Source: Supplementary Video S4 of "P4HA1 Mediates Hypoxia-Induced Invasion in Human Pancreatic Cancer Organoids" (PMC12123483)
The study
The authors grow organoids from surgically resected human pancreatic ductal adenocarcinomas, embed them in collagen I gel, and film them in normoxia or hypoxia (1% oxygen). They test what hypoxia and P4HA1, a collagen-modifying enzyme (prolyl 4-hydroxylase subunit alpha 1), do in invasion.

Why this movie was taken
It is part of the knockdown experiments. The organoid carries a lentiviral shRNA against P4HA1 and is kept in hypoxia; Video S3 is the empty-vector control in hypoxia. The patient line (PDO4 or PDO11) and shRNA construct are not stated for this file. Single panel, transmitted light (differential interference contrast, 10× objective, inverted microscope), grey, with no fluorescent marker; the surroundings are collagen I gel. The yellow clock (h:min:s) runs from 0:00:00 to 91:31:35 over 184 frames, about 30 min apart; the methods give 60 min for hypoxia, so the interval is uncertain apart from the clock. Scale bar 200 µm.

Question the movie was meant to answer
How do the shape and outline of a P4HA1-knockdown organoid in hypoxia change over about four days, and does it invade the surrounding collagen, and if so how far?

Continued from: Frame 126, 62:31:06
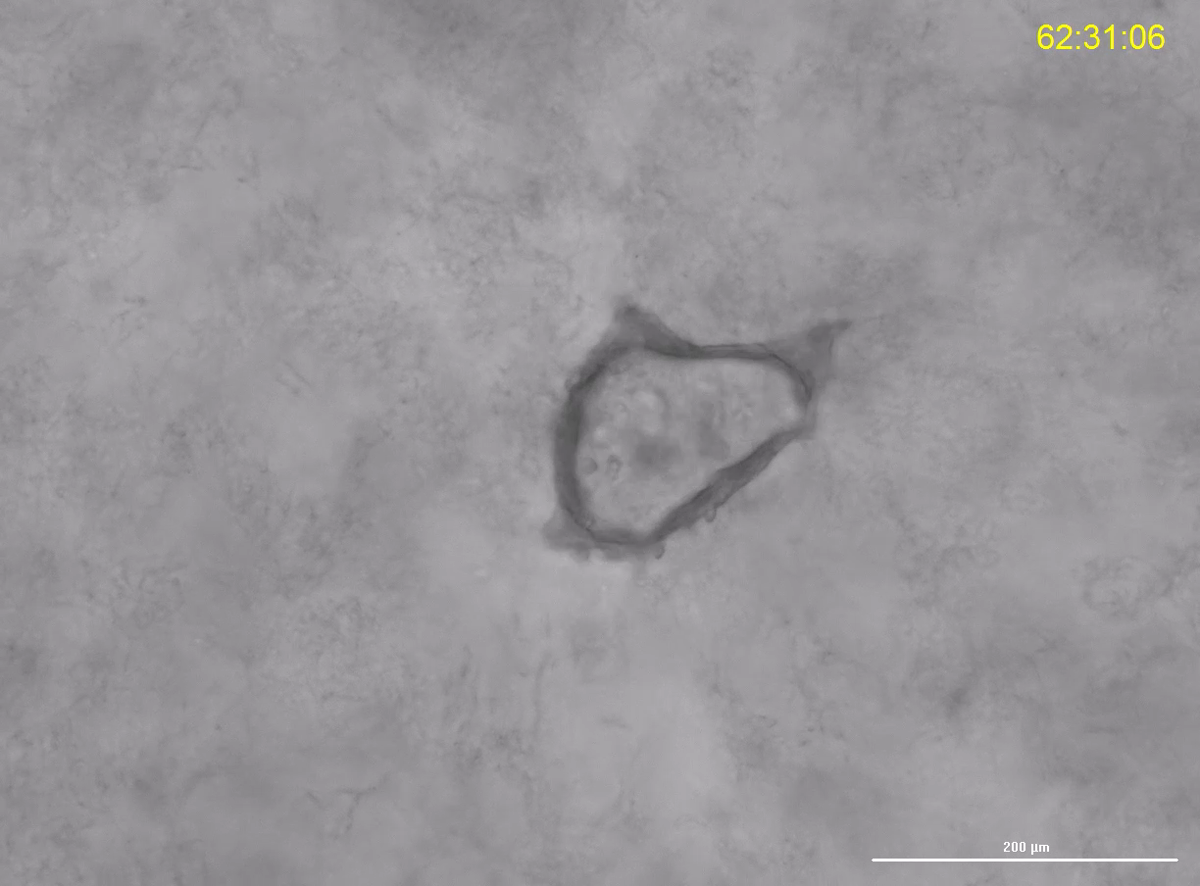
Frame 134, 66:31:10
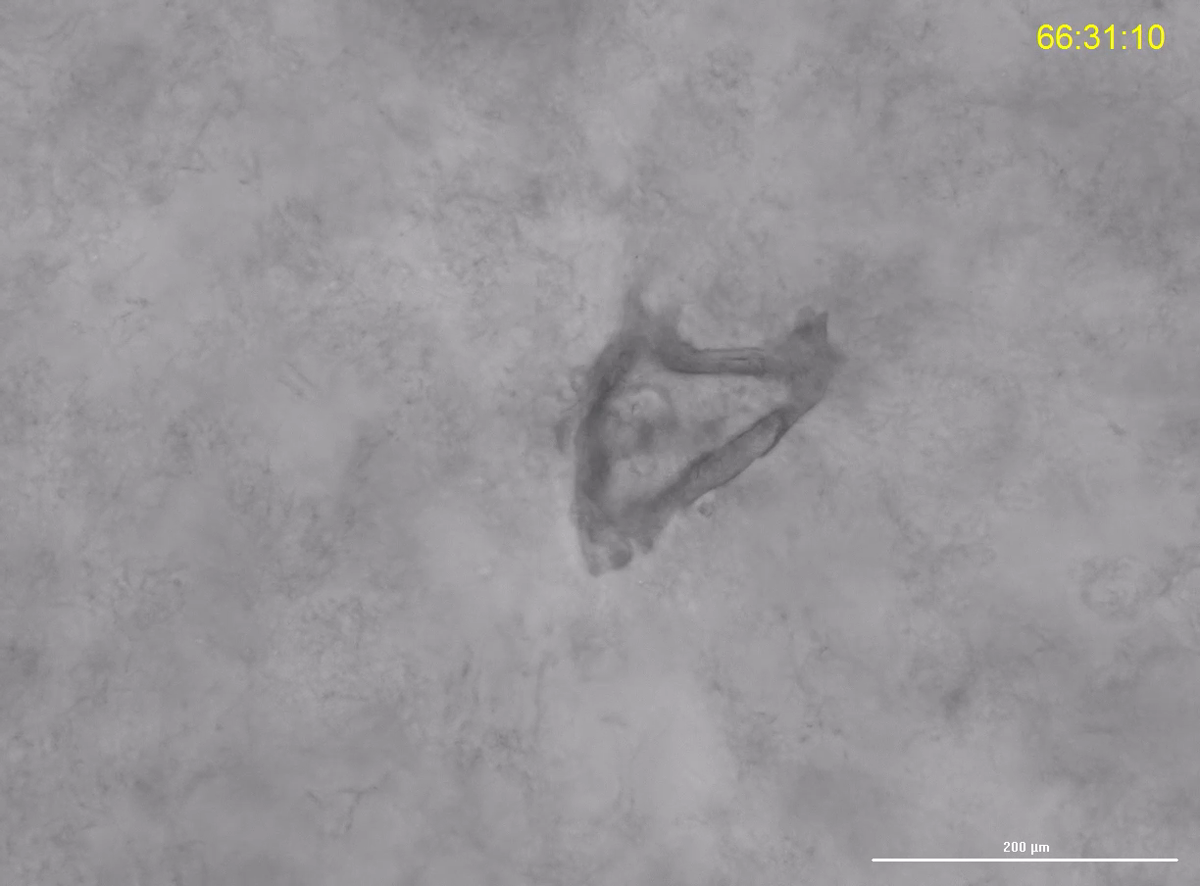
The cyst loses fluid for a fifth time, and as it shrinks its anchored corners pull the epithelium into a triangle. The lumen holds its size until about 64:31:08, then falls from roughly 145 by 120 to 120 by 90 µm, fastest after 66:01:09, while the wall thickens from about 10–12 to 15–20 µm. Leakage with actomyosin contraction remains likely. Before the collapse, the wall looks faint and narrow at the small corner beside the far protrusion, a possible weak site, but no breach is visible.

The corners act before and during the collapse. The far horn blunts, extends a rounded finger, splits into two lobes by 64:31:08, then retracts about 10 µm into a broad, forked tip. The lower skirt swings downward into a blunt, lobed outgrowth that now ends about 40 µm beyond the lumen, partly because the lumen retreated. Straight walls between corners suggest tension on integrin anchors.

The retreating flanks leave rounded bodies in the gel, again suggesting weak attachment. Protrusive cells stay joined to the cyst, with no strand.

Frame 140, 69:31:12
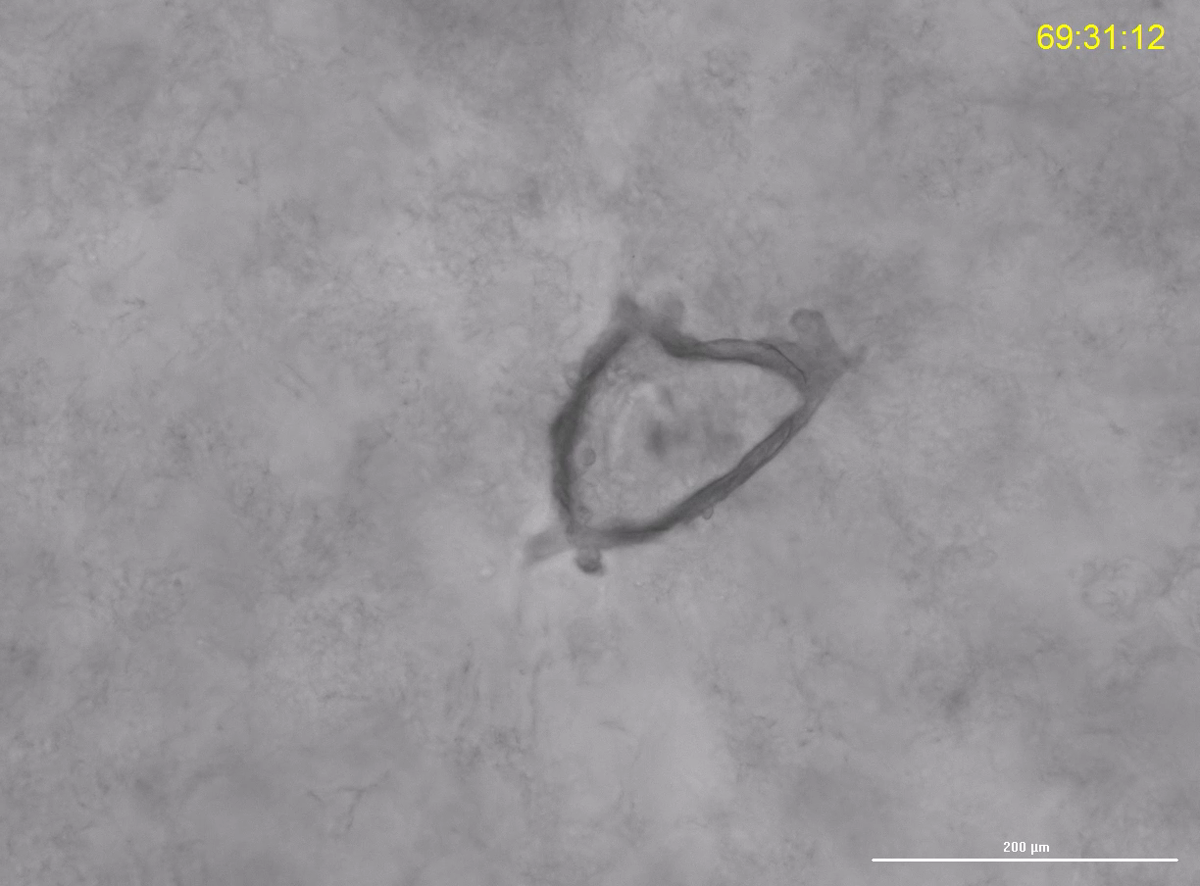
The cyst refills for a sixth time, while cells at its corners rework their protrusions without advancing far. From about 67:31:11 the lumen reopens steadily, from roughly 120 by 90 to 150 by 125 µm, and the wall thins from 15–20 to about 10 µm. Gradual filling after an abrupt loss again fits a resealed epithelium secreting fluid and stretching its cells. The corners still hold, so the cyst becomes a rounded triangle rather than a sphere.

The lower skirt's cells gather into two lobes by 68:01:11. One stays a dark knob about 15 µm across; the other turns sideways into a pointed process, then a blunter one roughly 30 µm long, so the direction of probing changes. At the far corner, the forked horn passes through a finger and a fan, ending as a rounded knob beside a thin spike that reaches about 10 µm further out. Such turnover suggests repeated actin-driven extension and retraction.

All protrusions remain attached, with no multicellular strand.

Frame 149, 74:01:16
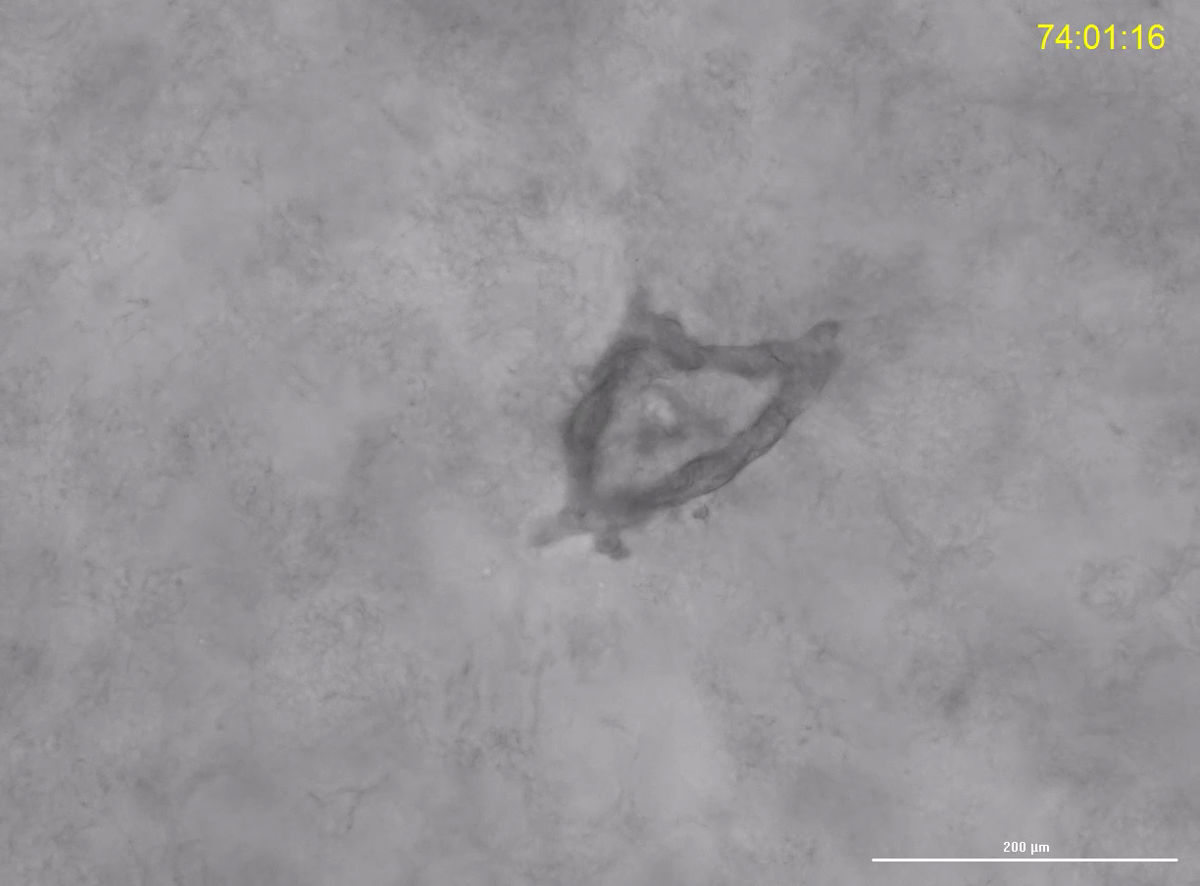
The cyst first completes its sixth refill, then collapses a sixth time, now in two steps. The lumen peaks near 155 by 140 µm at 71:01:14, drops to about 140 by 120 by 72:01:15 and holds for an hour. It then falls to roughly 120 by 85 µm by 74:01:16, perhaps a third of its peak volume if depth follows. The pause suggests a partial leak that resealed before a larger one, probably with actomyosin contraction; no breach is visible. The wall thickens to about 20 µm as its cells recoil.

The corners limit the recoil, so the sides between them flatten or bow inward. At the far corner, knob and spike merge into a fan, fork, and end as a narrow finger with no net advance. At the upper pole, the pointed peak persists while its neighbour extends, hooks over and sinks back. The lower process shortens, then re-extends. Retreating walls leave a rounded body in the gel, but no multicellular strand forms.

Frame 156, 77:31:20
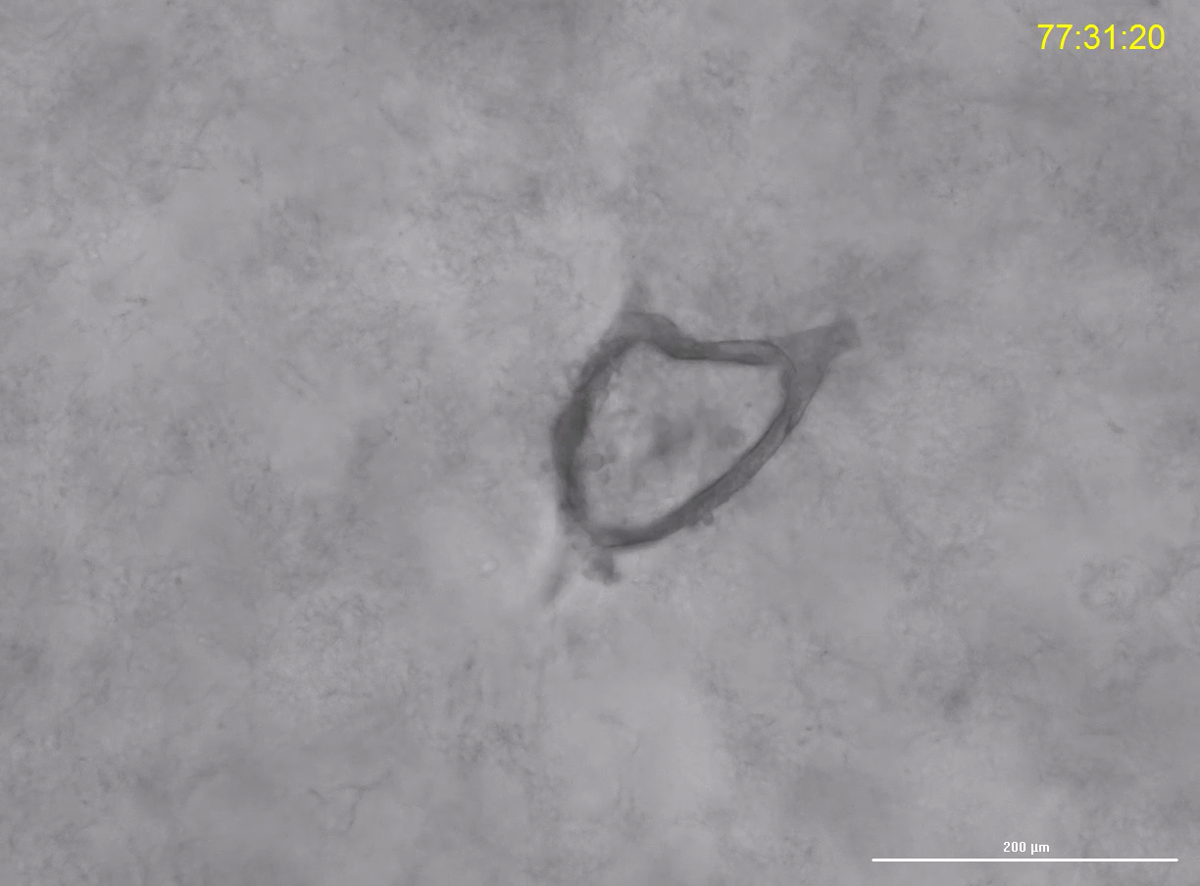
The cyst refills for a seventh time after about an hour's pause, while its corner cells stay anchored and keep probing. The lumen barely changes until about 75:01:17, then opens steadily from roughly 120 by 90 to 135 by 130 µm as the wall thins from about 20 to 10–12 µm. A lag and then gradual filling fits junctions resealing before secreted fluid can accumulate, though falling actomyosin tension could contribute.

At the far corner, the narrow finger broadens into a fan, curls into a rounded knob on a narrow neck by 76:31:19, then stretches into a tapered horn whose tip ends only about 10 µm further out. The lower process swings from sideways to downward within half an hour and thins, so the cells redirect probing rather than extend a path. The upper peak persists.

The lower flank swells against a rounded body that hardly moves, again placing it in the gel. No cell detaches and no multicellular strand forms.

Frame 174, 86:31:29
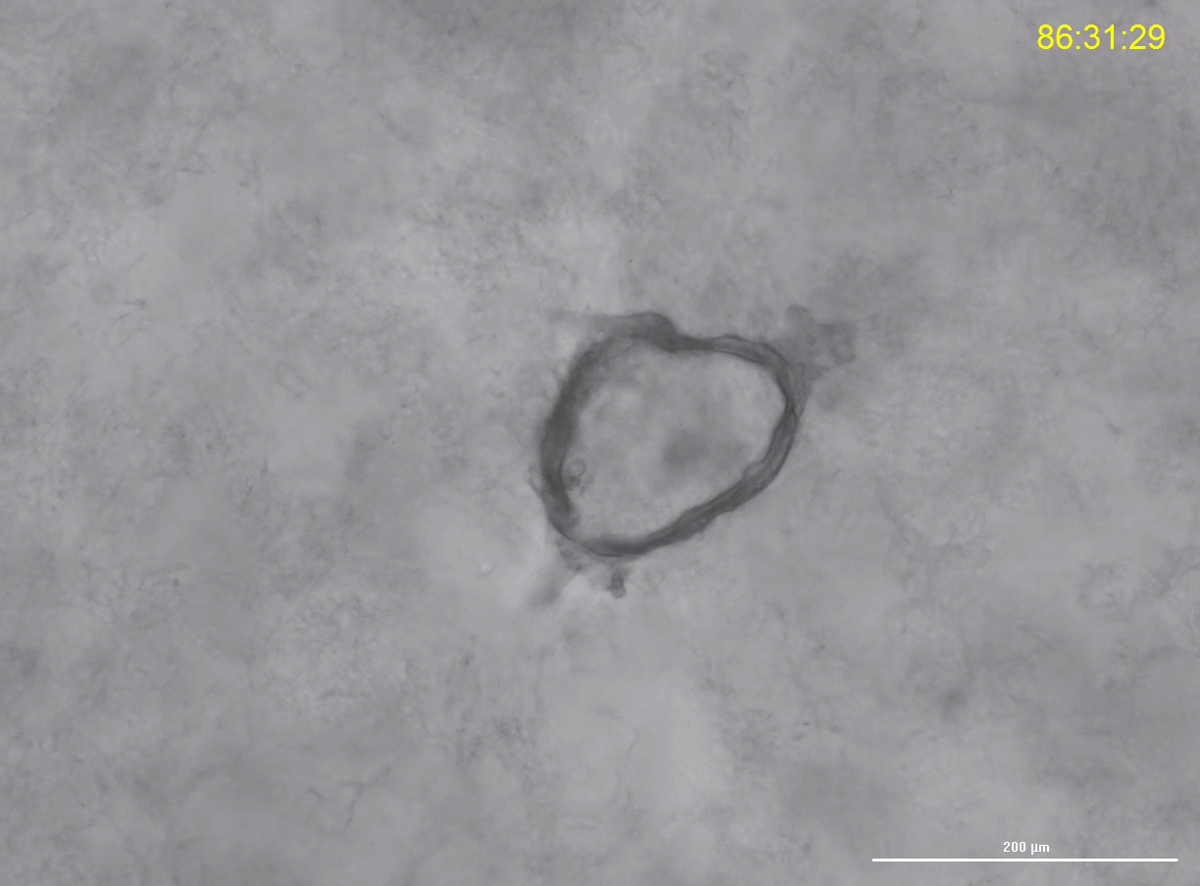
The cyst finishes its refill, slowly loses part of its fluid, and then swells again, with no abrupt collapse. The lumen enlarges until about 80:00, shrinks by about 17% in area by 83:30:27 as the wall thickens, then reaches roughly 145 by 130 µm by 86:31:29. The gel moves almost 1 µm further inward during the slow loss, so leakage or reabsorption probably goes with traction on the matrix. The once flat or inward-bowed upper wall then curves outward, and the triangle becomes a rounded oval.

This rounding coincides with the loss of an anchor. The upper peak, present for many hours, gains a second finger beside it by 83:31:27. Both are gone by 85:01:28, and a faint process then runs sideways, nearly along the wall, probably new probing after release from the collagen. At the far corner, the horn stretches into a clear finger reaching about 60 µm from the wall at 81:01:24, the deepest so far, then retracts into a knob, forks, throws out a thin branch and ends lobed, with no net advance. At the lower pole a blurred, out-of-focus process persists while the dark lobe beside it shrinks, its link to the wall unclear. No multicellular strand forms.

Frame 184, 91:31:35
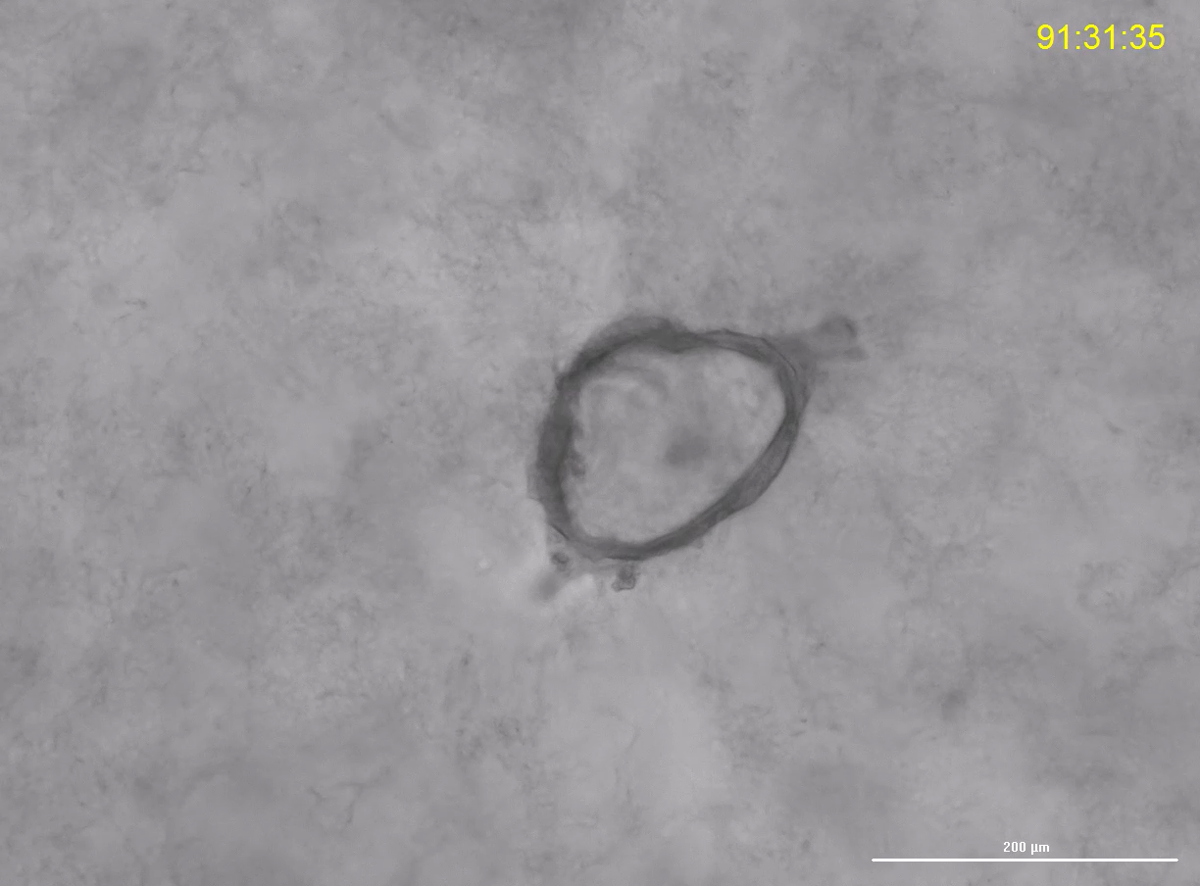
The cyst ends the recording inflated and still closed, without another collapse. Its lumen goes on filling, gaining about 15% in area by 90:00, and then slips back by a few percent. Secretion is probably close to balance with leakage and wall tension, with the epithelium sealed well enough to hold pressure. At the upper pole, the sideways process shortens and merges into a low, broad thickening, so the released anchor has not been replaced.

The far corner remains active. Its lobed cells gather into a single tapered finger by 87:31:31, blunt it by 89:01:33, then split it by 90:01:34 into two tips, one now a rounded knob. The outermost tip gains only about 5 µm, so protrusion and retraction nearly cancel. At the lower pole, a blurred process out of focus still reaches about 45 µm from the wall, while the dark lobe beside it breaks into small granular bodies, perhaps a dying cell or shed debris.

Over four days, the cyst has roughly doubled in diameter to about 180 by 160 µm, but its clearest surviving outgrowth reaches only about 40 µm beyond the wall and stays attached. No long multicellular strand formed. Invasion was local and limited; whether P4HA1 loss caused this requires the control and replicate organoids.

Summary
This hypoxic, P4HA1-knockdown organoid behaves as a closed epithelial cyst whose shape reflects luminal pressure, wall tension and grip on collagen. It starts about 90 µm across, smooth and without protrusions. It then fills gradually, probably by fluid secretion, and has six major volume losses: at 4–5, 23:30–24:30, 42:30, 52–58, 64:30–66:30 and 71–74 h, with smaller ones at 34–35 and 80–83 h. Several are too fast for cell loss or growth, suggesting leakage through loosened junctions with actomyosin contraction, though no breach is seen. The surrounding collagen jumps inward during abrupt collapses, by about 2 µm at 42:30, and is hardly pushed back by refilling, so the gel ends about 11 µm closer on average: the cells exert lasting traction.

Early basal protrusions (3–28 h) all withdraw to low bumps. From 34:30 one patch keeps its hold; the lumen extends toward it by 50 h, and anchored corners make the shrunken cyst triangular at 66:31. Their cells extend, fork and retract with little net advance. The upper anchor disappears by 85:01, and the cyst ends inflated and oval, about 180 by 160 µm, with one clear protrusion at the far corner and a blurred one at the lower pole.

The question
The movie answers the descriptive question largely; the effect of knockdown needs comparison. The outline changes from smooth and round (0:00:00) to pointed (3:00:03), drawn into a corner (42:00:41), triangular (66:31:10) and finally oval with a forked outgrowth (91:31:35). Invasion is local and limited: the far outgrowth reaches about 60 µm beyond the wall at 81:01 and about 40 µm at the end, and stays attached. The far tip moved roughly 70–80 µm between 42 h and the end, but much of that came with expansion of the whole cyst. No long strand or clearly detached invading cell appears; cells out of focus could be missed.

The hypoxic control in Video S3 starts larger and stays rounded until about 40 h. It then becomes star-shaped, with several corners and processes, and draws its gel inward about three times as far (roughly 30 µm). This fits weaker invasion and traction after knockdown, but it is one organoid against one, of different size. Replicates and P4HA1 rescue are needed.

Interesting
1. The cyst repeatedly fills and deflates. Junctions may fail under pressure and reseal, or contraction may expel fluid. In mouse pancreatic organoids, opening tight junctions is enough to collapse the lumen (PMC12807866). The inward jump of the gel shows tension in the wall, but a leak would also let that tension act. The cycles are certain, the mechanism is not. Luminal dextran with a junction reporter would reveal leaks; CFTR or myosin inhibitors would separate secretion from contraction.

2. Anchored corners persist while their protrusions turn over. Cells grip and pull collagen yet may fail to open a path or draw others along. I am fairly sure of the pattern and unsure of the cause. Collagen reflection imaging, calibrated traction measurements, and integrin or MMP inhibition would test it, alongside P4HA1 rescue.

3. The wall covers roughly three times more area at the end yet stays about 10–15 µm thick, so its tissue volume probably rose at least twofold. This suggests proliferation in hypoxia, not stretching alone. I am moderately sure, since depth is unseen and focus affects apparent thickness. Nuclear-labelled three-dimensional imaging or EdU would test it.

